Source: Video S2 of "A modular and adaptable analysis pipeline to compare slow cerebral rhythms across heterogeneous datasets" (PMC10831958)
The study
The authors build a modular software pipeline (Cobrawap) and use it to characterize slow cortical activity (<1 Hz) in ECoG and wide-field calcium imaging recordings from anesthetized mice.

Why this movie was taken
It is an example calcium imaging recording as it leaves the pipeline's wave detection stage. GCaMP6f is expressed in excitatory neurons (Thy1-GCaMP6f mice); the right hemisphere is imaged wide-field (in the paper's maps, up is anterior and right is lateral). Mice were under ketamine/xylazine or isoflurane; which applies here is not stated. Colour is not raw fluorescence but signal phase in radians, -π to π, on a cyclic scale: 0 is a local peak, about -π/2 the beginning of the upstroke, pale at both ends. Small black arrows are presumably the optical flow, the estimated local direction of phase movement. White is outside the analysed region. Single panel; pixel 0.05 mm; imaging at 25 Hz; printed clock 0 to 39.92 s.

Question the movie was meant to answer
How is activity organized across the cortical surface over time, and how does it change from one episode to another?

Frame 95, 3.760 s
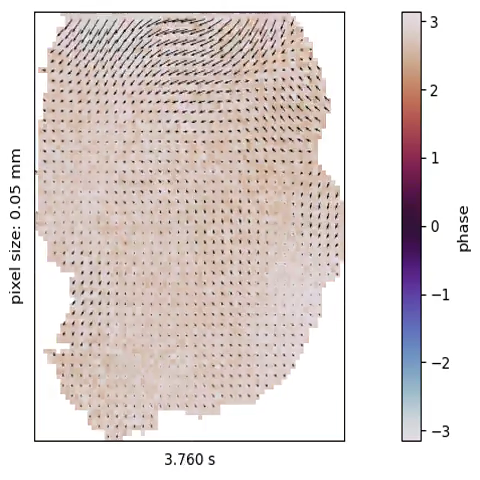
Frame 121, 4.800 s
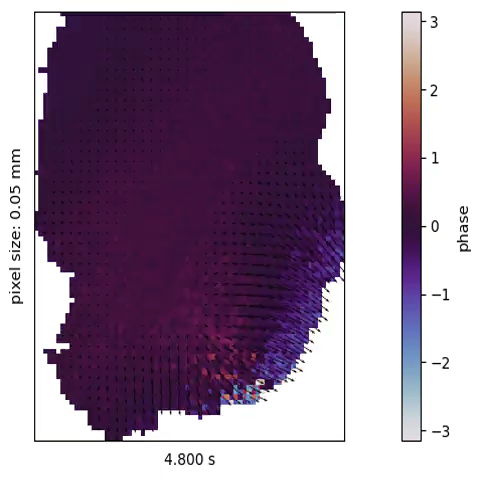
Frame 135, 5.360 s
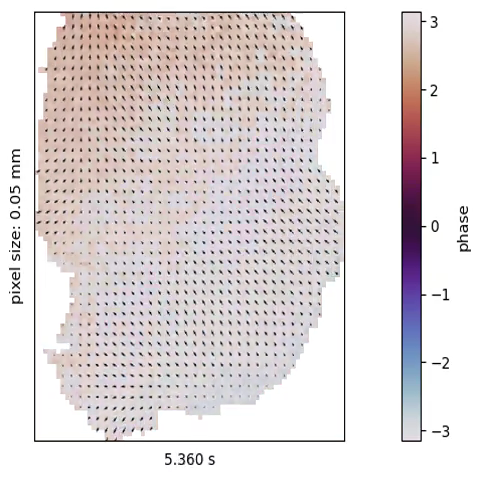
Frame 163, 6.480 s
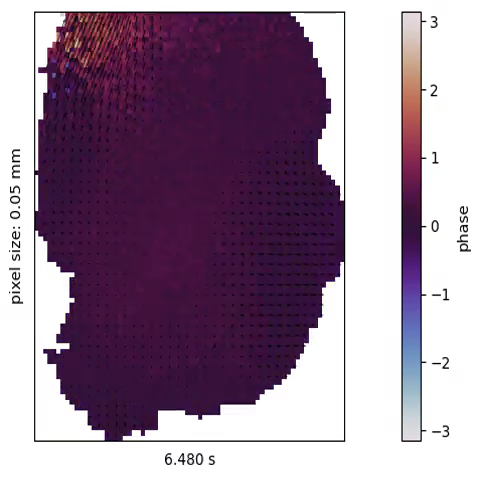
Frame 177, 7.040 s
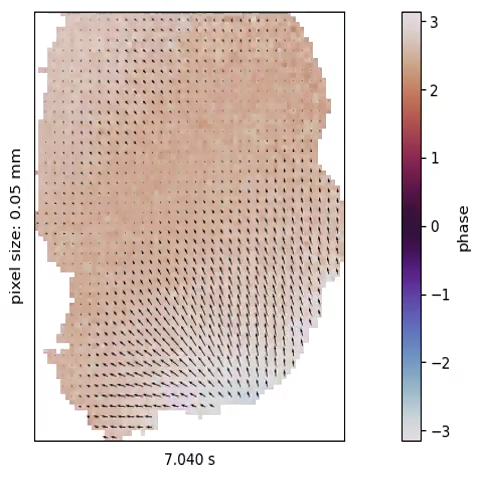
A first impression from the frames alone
Possible phase singularities where neighbouring cortex is in nearly every phase of the cycle. At 4.80 s a small posterior-edge patch sits among cells just past peak (about 1), near trough (about ±3 to -2), rising (about -1 at the rim) and at peak (about 0). Circling that spot seems to pass through a whole cycle, as around a rotating wave centre or a point where the slow oscillation vanishes. Continuous phase requires such defects, or lines of zero amplitude, if two regions complete different numbers of cycles, so they could be how the front and back of cortex uncouple. Rotating activity would mean excitation locally re-enters cortex that has just recovered. Noise in weak signal is a serious alternative.

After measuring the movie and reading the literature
Brief phase defects, not rotating waves, in cortex
In one 40 s recording from an anesthetized mouse, spots where every phase of the slow rhythm meets appear in about ten brief episodes, but none was seen to last long enough to rotate; about half coincide with the front of cortex counting a cycle that a patch at the back skips.

The question was whether the slow rhythm in this hemisphere contains points around which all phases meet, and whether they signal rotating, re-entrant activity. Two limits come first: the movie shows phase but not amplitude, and there is a single calcium recording, seen every 0.08 s.

I recovered each pixel's phase from its colour. All 16 triggers of the paper's example pixel have a matching decoded upstroke, so figure and movie are evidently one recording, probably under ketamine/xylazine.

None of the four frames the reader named holds a singularity: winding vanishes after one pixel of smoothing, and at 4.80 s it is scatter at the imaging edge. But inside the stated window, at 4.64 s, the posterior patch holds a real pair of opposite defects 0.45 mm apart that survives three-pixel smoothing. The whole movie has ten such episodes, 16 of 480 frames.

They do not rotate. The longest lasts 0.32 s or less, a fifth of a cycle; surrogates with the same correlations have more defect frames (58) and longer runs, while a synthetic spiral was found in 20 of 20 frames. Defects sit where neighbouring pixels disagree strongly, as expected if local modulation nearly vanishes; that step is inference.

The reader's second idea, that defects are where front and back uncouple, holds in part. Anterior cortex completes 27 cycles and a central posterior patch 21, through six steps in the first 23 s. Five of six steps fall on robust defects, against 0.4 expected by chance. Around 10.9 s one sees it: anterior cortex passes its peak while posterior cortex stays near trough or upstroke, and both then rise together.

Several results narrow this. Continuous phase demands the coincidence, so it is no mechanism. Half of the episodes leave no lasting slip, and one slip has no defect. The six-cycle gap is ordinary: 42% of linear surrogates reach it. Other posterior patches lose only one to five cycles. What is less ordinary is that the steps are few and all in one direction, 6 against a surrogate mean of 15.5.

Failed invasion by small anterior events and Hilbert phase treating small humps badly remain equally open. The paper notes that its triggers drop peaks lacking a full rotation, plots partial wavefronts, and left its critical-point block unused. Nearest known work finds sources, sinks and saddles in mouse delta waves. Overall: real, brief phase slips of a known kind, and no sign of re-entry.

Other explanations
1. Re-entrant rotating waves: about 3%. For: true winding over several-pixel loops in 16 of 480 frames. Against: 0 of 10 episodes lasts beyond about 0.2 cycle; fewer and no longer-lived than surrogates. Motion faster than 0.08 s sampling is not excluded.
2. Pixel noise alone: certain enough for 4.80, 6.48, 19.36, 33.04 s (0 of 4 survive 1 px smoothing); about 10% for the robust pairs. For: 168 of 500 frames have single-cell defects but only 27 after 1 px smoothing. Against: 12 of 500 frames keep defects at 3 px; the 10.96 s pair is about 3 mm apart.
3. Hilbert/filter treatment of a non-sinusoidal signal: not exclusive of the best account and about as likely as biology to explain skipped cycles. For: retrograde phase steps in 7.9% of posterior vs 1.0% of anterior time; the paper says such triggers drop peaks without a full rotation.
4. Linear mixing of two regions with different spectra: explains the net cycle gap (42% of surrogates); does not readily give only 6 one-directional steps (surrogate minimum 6, mean 15.5) or the scarcity of defects.
5. Decoding, arrows or compression: about 4%. Against: Fig. 6A match, and patches visible in frames.

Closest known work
Nearest opened: PMC8055070 (passages): delta-band voltage imaging in anesthetized mice; sources, sinks and saddles at phase-velocity zeros, checked by duration and radius. Same: local singular patterns in anesthetized mouse slow waves. Differs: velocity-field zeros, not winding of phase. Left as new: only the timing of phase defects against regional cycle slips, in one recording.
PMC12234817 (passages): human spindle spirals around phase singularities with near-zero core amplitude, surrogate-tested, kept only at three or more rotations. Ours never rotate.
PMC6292652 (passages): method; warns filtered noise gives short local patterns.
PMC10011502 (passages): ketamine/xylazine GCaMP6f mouse wave modes; no defects found with my search terms.
PMC5401891 (passages): slow-wave motifs; says slow waves may be local with neighbours in another state, so regional skipping is a known kind of event.
PMC5552747 (abstract only): moving nodal lines in heart tissue.
PMC4433058 (Huang 2010): not available, citation only.

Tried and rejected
Rotation: 0 of 10 episodes. Named spots at 4.80, 6.48, 19.36, 33.04 s: 0 of 4 after smoothing. Unusual net front-back gap: rejected, 42% of surrogates reach it. A single slip count for all posterior cortex: rejected, 1-6 by patch. Smooth low-rank modes as sole cause: top 8 SVD modes give defects within one frame of 11/16 data frames but not at 4.64 s, inconclusive. Per-pixel cycle map: ambiguous along noisy boundaries. ECoG: too coarse. Limits: 0.08 s frames; surrogates built from unit-amplitude phase, not raw signal, so defect-frequency comparison is indicative.

